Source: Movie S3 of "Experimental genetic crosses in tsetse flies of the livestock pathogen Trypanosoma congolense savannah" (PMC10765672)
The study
The authors infect tsetse flies (Glossina pallidipes) with mixtures of two strains of the parasite Trypanosoma congolense savannah, one expressing red and one green fluorescent protein, then dissect the flies and examine live trypanosomes from different organs to test whether the strains mate.

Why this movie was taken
It is part of the search for the life cycle stages involved in genetic exchange. It shows a live trypanosome from the proboscis of a fly infected with strains Gam2 RFP and 1/148 GFP, 28 days after infection. Parasites were released from pooled proboscides into saline, washed and stained live with Hoechst 33342, a DNA dye that labels the nucleus and the kinetoplast (mitochondrial DNA). Red reports RFP and green GFP; a cell with both looks yellow in the merge. In epimastigotes the kinetoplast is anterior or next to the nucleus; in trypomastigotes it is posterior. The file opens with a title card; Hoechst fluorescence (blue) is in the final frames. Frame interval and scale are not stated.

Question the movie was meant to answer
What are the fluorescence colour, shape and movement of this cell, and where do its kinetoplast and nucleus lie?

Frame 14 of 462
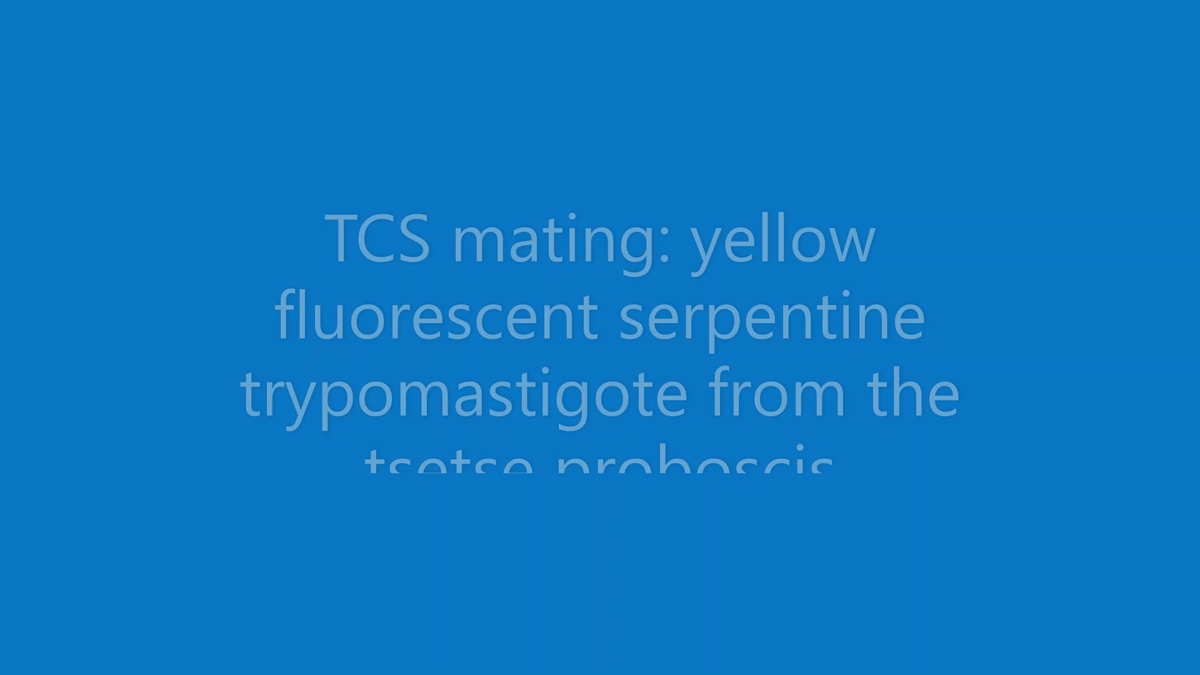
The system is a single-celled parasite, *Trypanosoma congolense* savannah, late in its passage through the tsetse fly. From other work, the parasites multiply in the midgut, migrate forward to the proboscis, attach there as epimastigotes and eventually produce infective metacyclics (PMC3384477). A single flagellum runs along the body and drives swimming, usually with the flagellar tip leading. The kinetoplast is physically tethered to the flagellum's basal body, so its position relative to the nucleus shows how the cell is organised: posterior to the nucleus in a trypomastigote, anterior or beside it in an epimastigote.

The cross uses each parent's fluorescent protein as a tag. A cell containing both RFP and GFP would suggest that Gam2 RFP and 1/148 GFP have mated, giving a hybrid or a descendant of one. Dual fluorescence alone cannot separate a true nuclear hybrid from a cell that only received the other strain's cytoplasm, and overlapping cells could mimic it. Hoechst will place the nucleus and kinetoplast.

No parasite is visible yet. The title card announces a "yellow fluorescent serpentine trypomastigote", which is the authors' identification; if yellow here means RFP plus GFP in one cell, that, its sinuous shape, its movement and its organelle order remain to be checked in the coming frames.

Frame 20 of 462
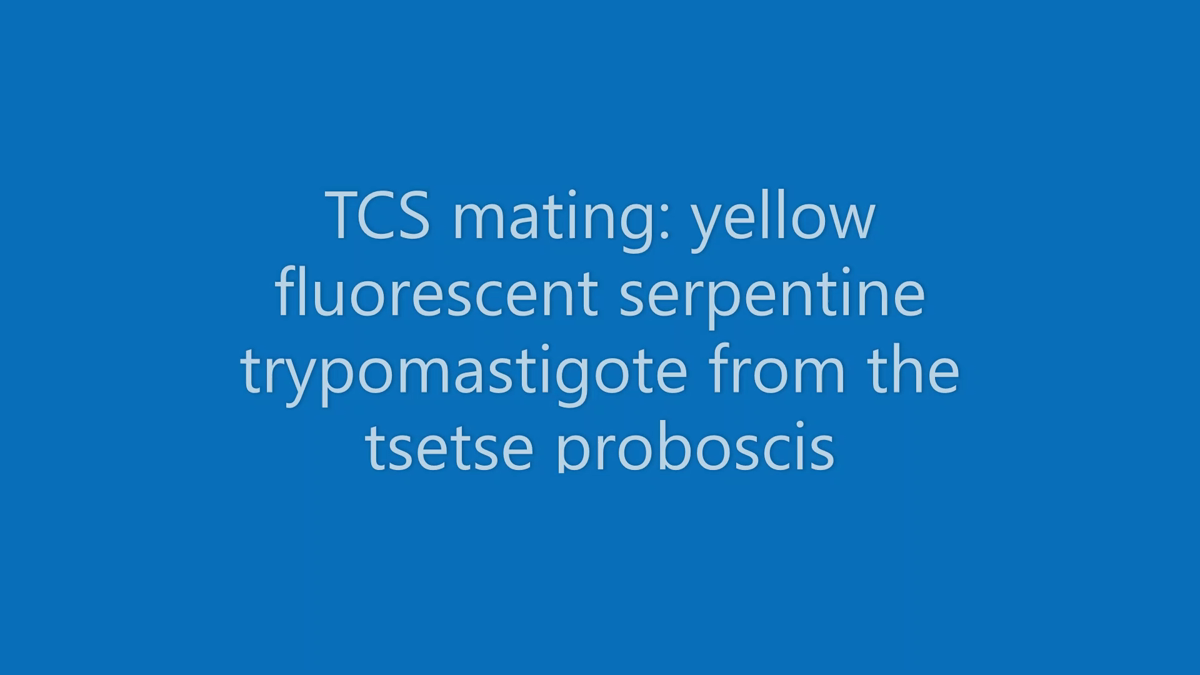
The parasite has not appeared yet: these frames still show only the title, so they give no evidence about its fluorescence, swimming or organelles.

The label "trypomastigote from the proboscis" leaves its developmental history open. In other work on *T. congolense*, long trypomastigotes reach the proboscis from the midgut before becoming attached epimastigotes, and trypomastigotes form there again as parasites mature toward metacyclics. A trypomastigote carrying both proteins could therefore be a newly formed mating product or a later descendant of one. Its location at day 28 shows where it was recovered, not necessarily where the strains exchanged genes.

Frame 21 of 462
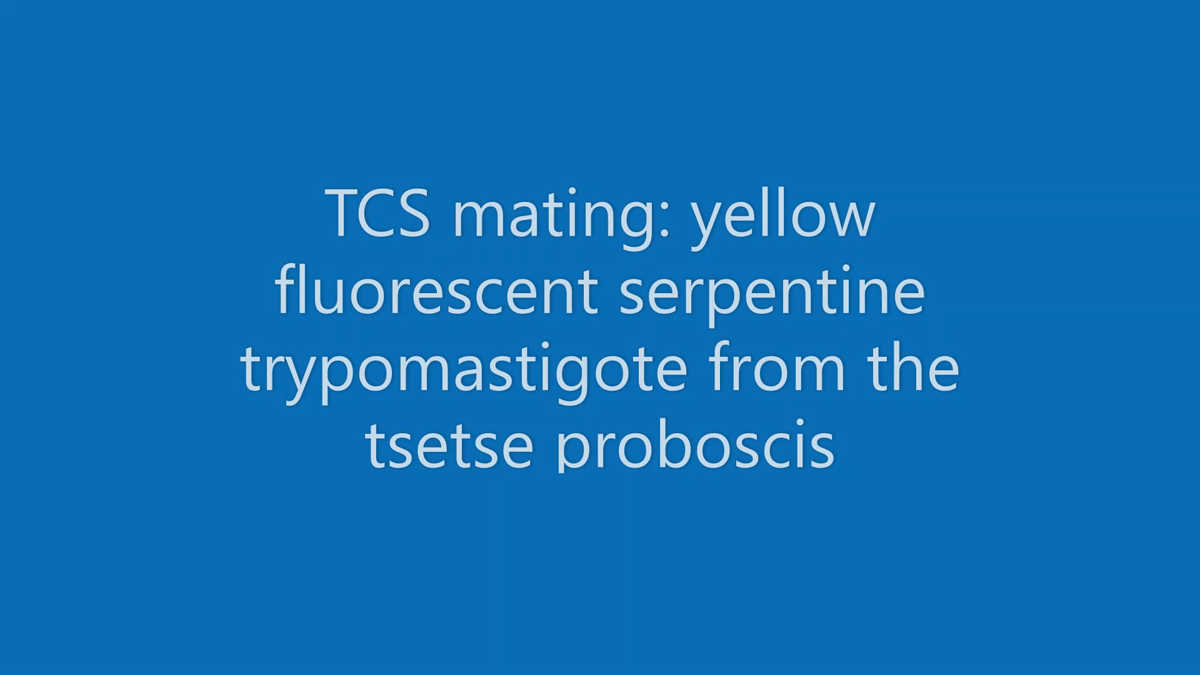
The parasite is still not in view; only the title card shows, so this interval adds no evidence about its RFP and GFP content, its swimming or its organelle order, and the questions raised earlier stay open.

"Serpentine" on the card is the authors' description, and it makes a prediction the movie can test. In trypanosomes generally, the flagellum is attached along much of the cell body, so each bending wave also bends the flexible microtubule-supported body. A long, slender cell should therefore show several curves that travel along it as it swims. If the curves instead stay fixed while the cell drifts, the shape would be a held posture or a sign of a cell in poor condition after dissection and washing, and would say less about its life cycle stage.

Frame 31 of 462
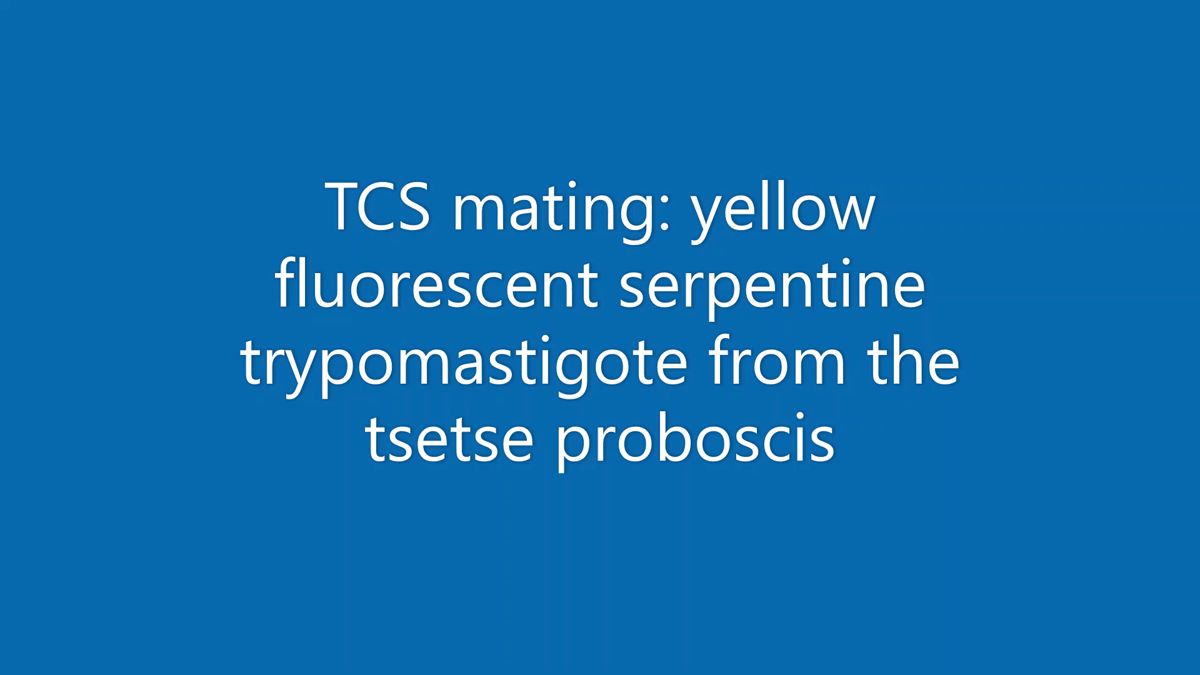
The parasite is still hidden behind the title card, so this interval tells us nothing new about its fluorescence, swimming or organelle order.

When it appears, the balance of RFP to GFP will be worth judging as well as the presence of both. A cell that inherited both reporter genes should keep making both proteins and pass that ability to its daughters. A cell that only received the other strain's cytoplasm would carry borrowed protein, which should fade through turnover and be halved at each division. Strong signal from both proteins throughout one cell would therefore fit inherited genes or a recent exchange, while a faint second signal would leave cytoplasmic transfer more likely. One cell at day 28 cannot settle this, because the two reporters may also differ in expression and brightness.

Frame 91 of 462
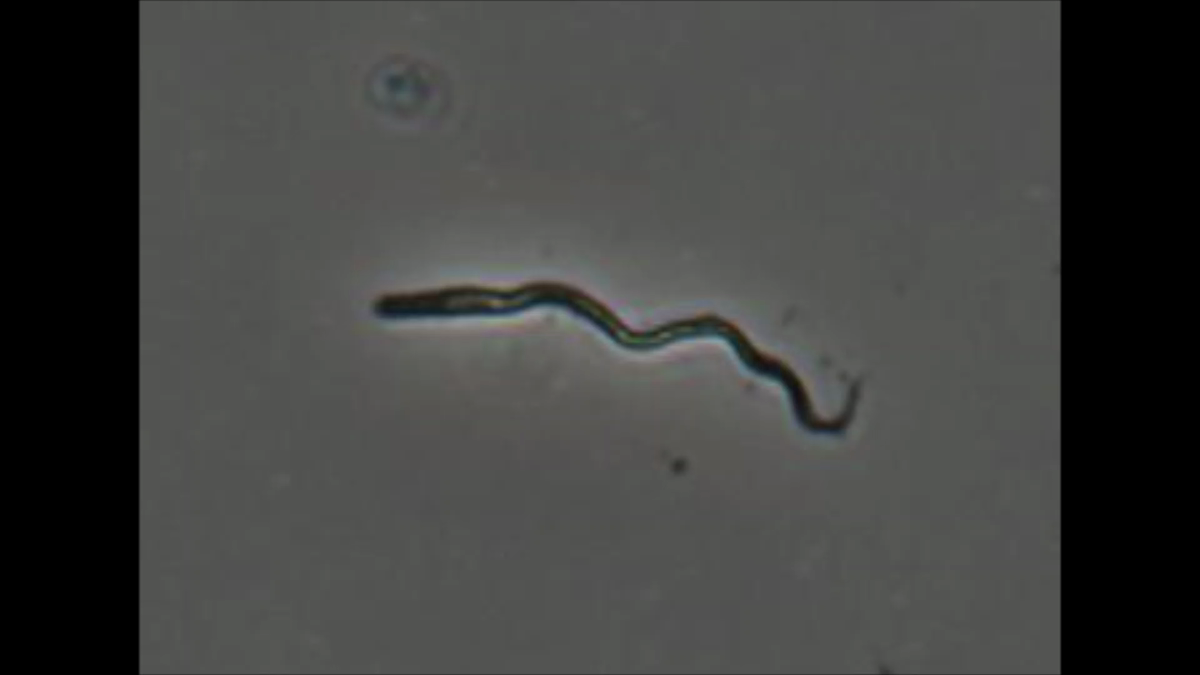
The trypanosome is now in view as one long, slender cell thrown into several bends, which fits the authors' word "serpentine". One end is blunt and nearly straight, while the other tapers to a thin, hooked tip. The blunt end is probably posterior and the tapered end anterior, where the flagellum finishes. The bends tighten toward the tapered end, as expected if the attached flagellum is bending the body. In trypanosomes generally, forward-swimming waves start at the flagellar tip and run back toward the base. A single view cannot show whether these curves travel or are held, so active swimming remains untested.

No second trypanosome lies across this one, which makes overlapping cells a less likely source of any mixed signal. The image looks like phase contrast, so it reports cell outline and density rather than RFP or GFP, and the faint tints along the edges are probably optical. Nucleus and kinetoplast cannot be identified yet, so the trypomastigote label is still unconfirmed.

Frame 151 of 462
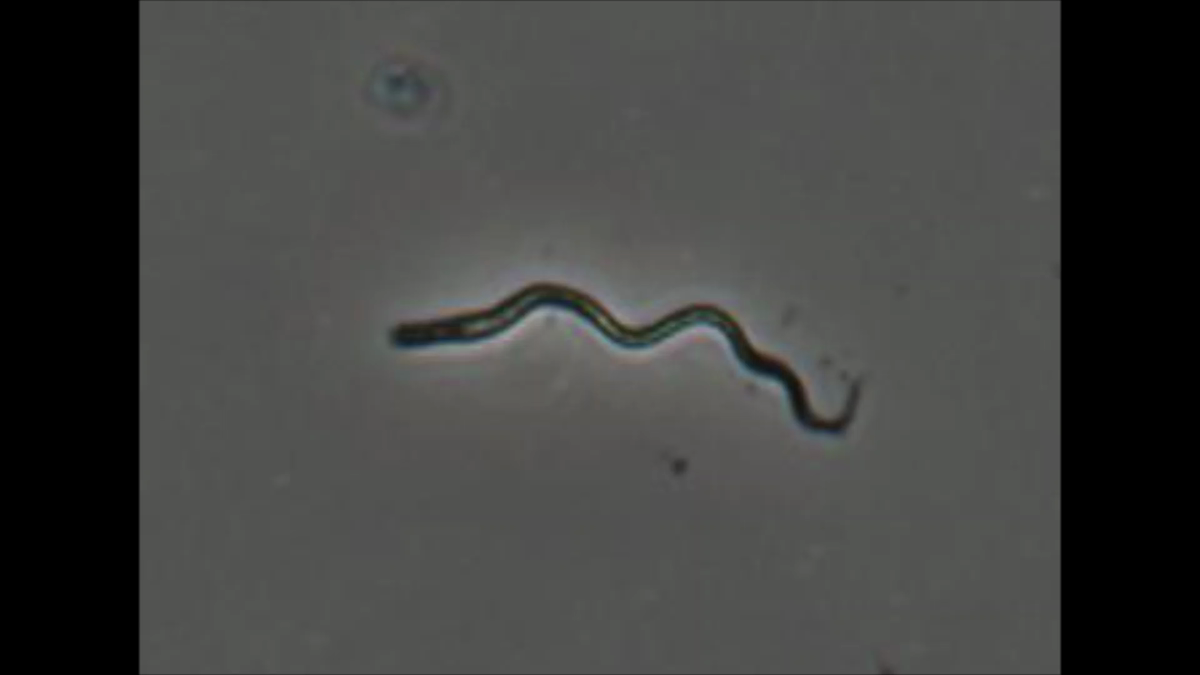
The trypanosome is alive and bending, but it is not swimming: its blunt half flexes strongly and its middle bends deepen slightly, while about the front third, including the hooked flagellar tip, keeps the same shape and place. The mixed result answers my earlier either/or test of travelling versus held curves. The front is probably stuck to the glass or debris. *T. congolense* attaches by its flagellum in the proboscis, and forms taken from the fly's proventriculus also attach to glass by their anterior end (PMC5957336), but nothing here shows specific attachment.

The blunt end first lifts slightly to one side. A shallow bend then appears near it, shifts toward the middle and merges with the older crest into one deeper arch, while the blunt end swings well to the other side and is drawn inward by about 3% of the body length. If that end is posterior, this bend moved base to tip, opposite to the usual forward-swimming wave. In *T. brucei*, such reversed waves accompany reorientation (PMC9536576). Passive recoil against an anchored front, or faster beats missed between sampled views, could also explain it.

RFP, GFP and organelle order remain untested.

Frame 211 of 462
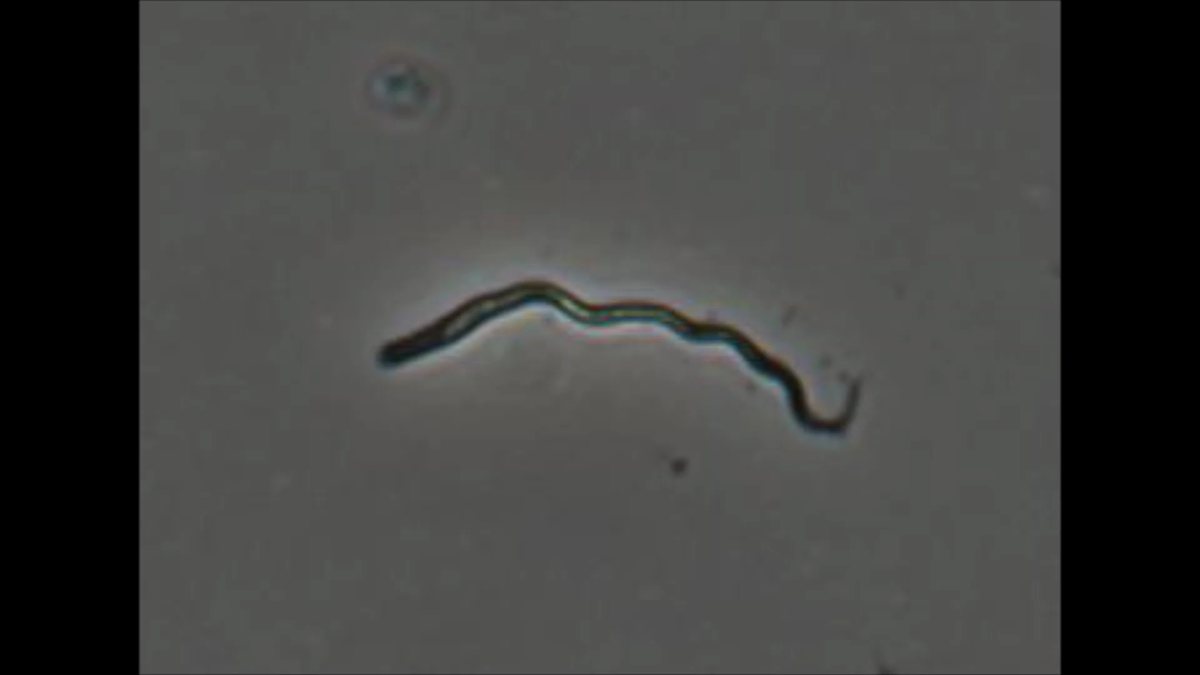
The flagellum is now bending the trypanosome in the opposite sense to the last interval. Behind the tapered front, the middle trough and the crest ahead of it shift toward the blunt end and flatten, while a new shallow dip forms in front of them. The first crest hardly moves. If the blunt end is posterior, bends are passing from tip to base, the usual forward-swimming direction, so the earlier base-to-tip shift was not this cell's settled beat.

The middle region now moves strongly as well, and only about the front third, with its hook, keeps its place. With that part probably stuck, the waves give no net swimming. As the bends flatten, the blunt end is pushed slightly outward, then swings down. Passive unbending of the elastic body could contribute, since the bends shrink as they move.

RFP, GFP and organelle order remain untested.

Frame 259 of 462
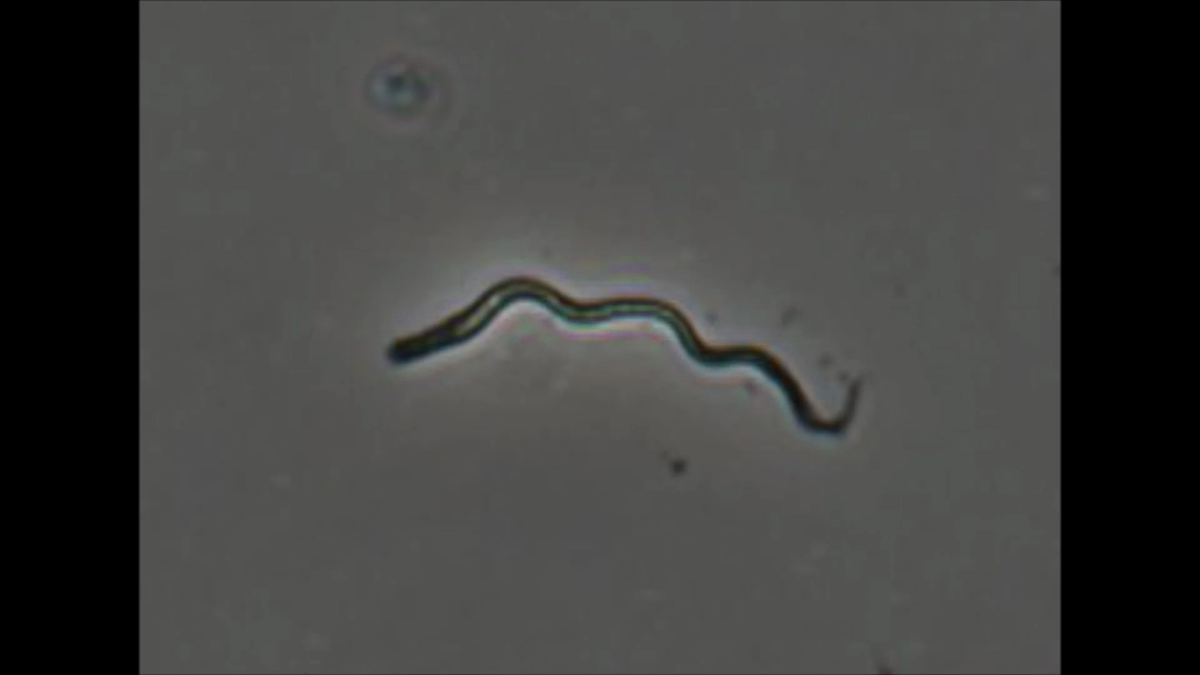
The trypanosome is bending more deeply along its length, drawing its free end inward instead of swimming. The shallow dip behind the tapered front deepens, most clearly at the end of the interval. The first crest behind the blunt end becomes more sharply curved and moves slightly toward that end. With the hooked tip still held in place and the body little changed in length, deeper bends bring the two ends closer, so the blunt end moves inward.

Growing bends are hard to explain by the passive unbending I suggested before. They fit dynein motors sliding the flagellum's microtubules and bending the attached body, although motor activity is not visible here. The front dip shifts slightly toward the tip while the crest moves the other way, so this is not a clean tip-to-base wave. Bending now reaches further forward than before, leaving only about the front quarter, hook included, in place.

RFP, GFP and organelle order remain untested.

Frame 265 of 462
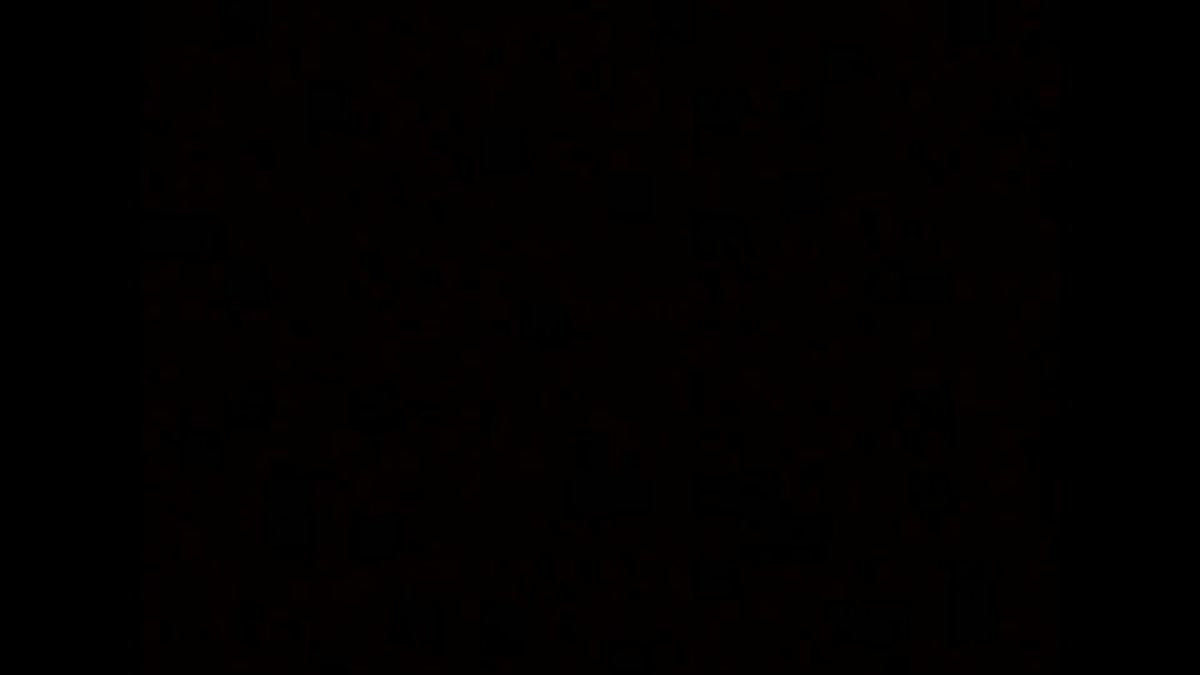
The trypanosome cannot be seen in this frame. The field has gone almost completely dark, most likely because the transmitted light is off between imaging modes, so the cell has not necessarily left, died or stopped beating. The darkness is also no evidence that it lacks RFP or GFP: even strongly brightened, the frame holds only blocky compression noise, with no cell-shaped signal.

If fluorescence follows, the cell's movement becomes a useful check. Free RFP and GFP made in one cytoplasm should both fill the same bent body from the blunt end to the tapered front. If the two are recorded one after the other, the flexing body may sit differently in each, while the hook, which has kept its place so far, should still line up. A mismatch in posture alone would therefore not mean two cells. RFP, GFP and organelle order remain untested.

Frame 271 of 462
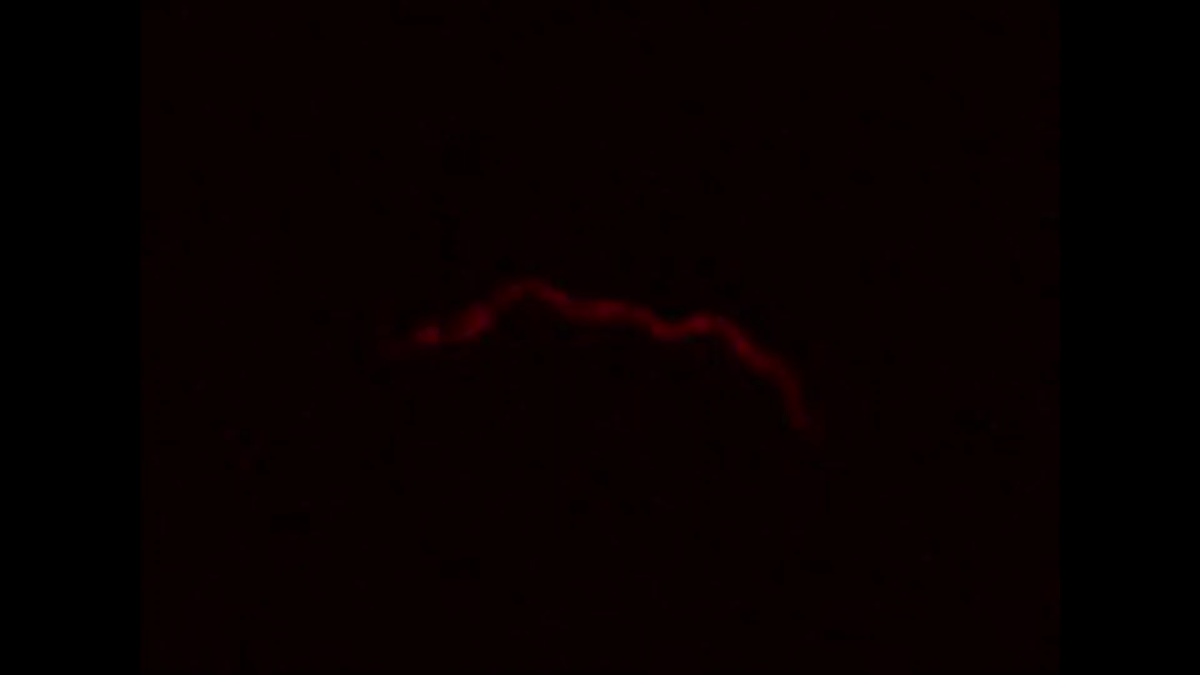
The trypanosome contains RFP: a continuous signal now traces one long, sinuous cell. It therefore carries the Gam2 reporter protein, either because it inherited the gene or because it received the protein from another cell. RFP alone would equally fit an unmated Gam2 parasite, so mating is still undecided. The lack of visible GFP does not count against it, because this looks like an RFP-only view.

RFP extends along most of the body, as expected of free protein in the cytoplasm, and fades toward both ends, where there is probably less cytoplasm or the cell leaves the focal plane. Brighter patches and a weak gap near one end could reflect thickness, focus or organelles that exclude the protein, so they cannot locate the nucleus or kinetoplast.

The cell keeps several bends, but a single fluorescent view cannot show whether they are travelling. The preceding darkness was an imaging transition, not loss of the cell. GFP and organelle order remain untested.

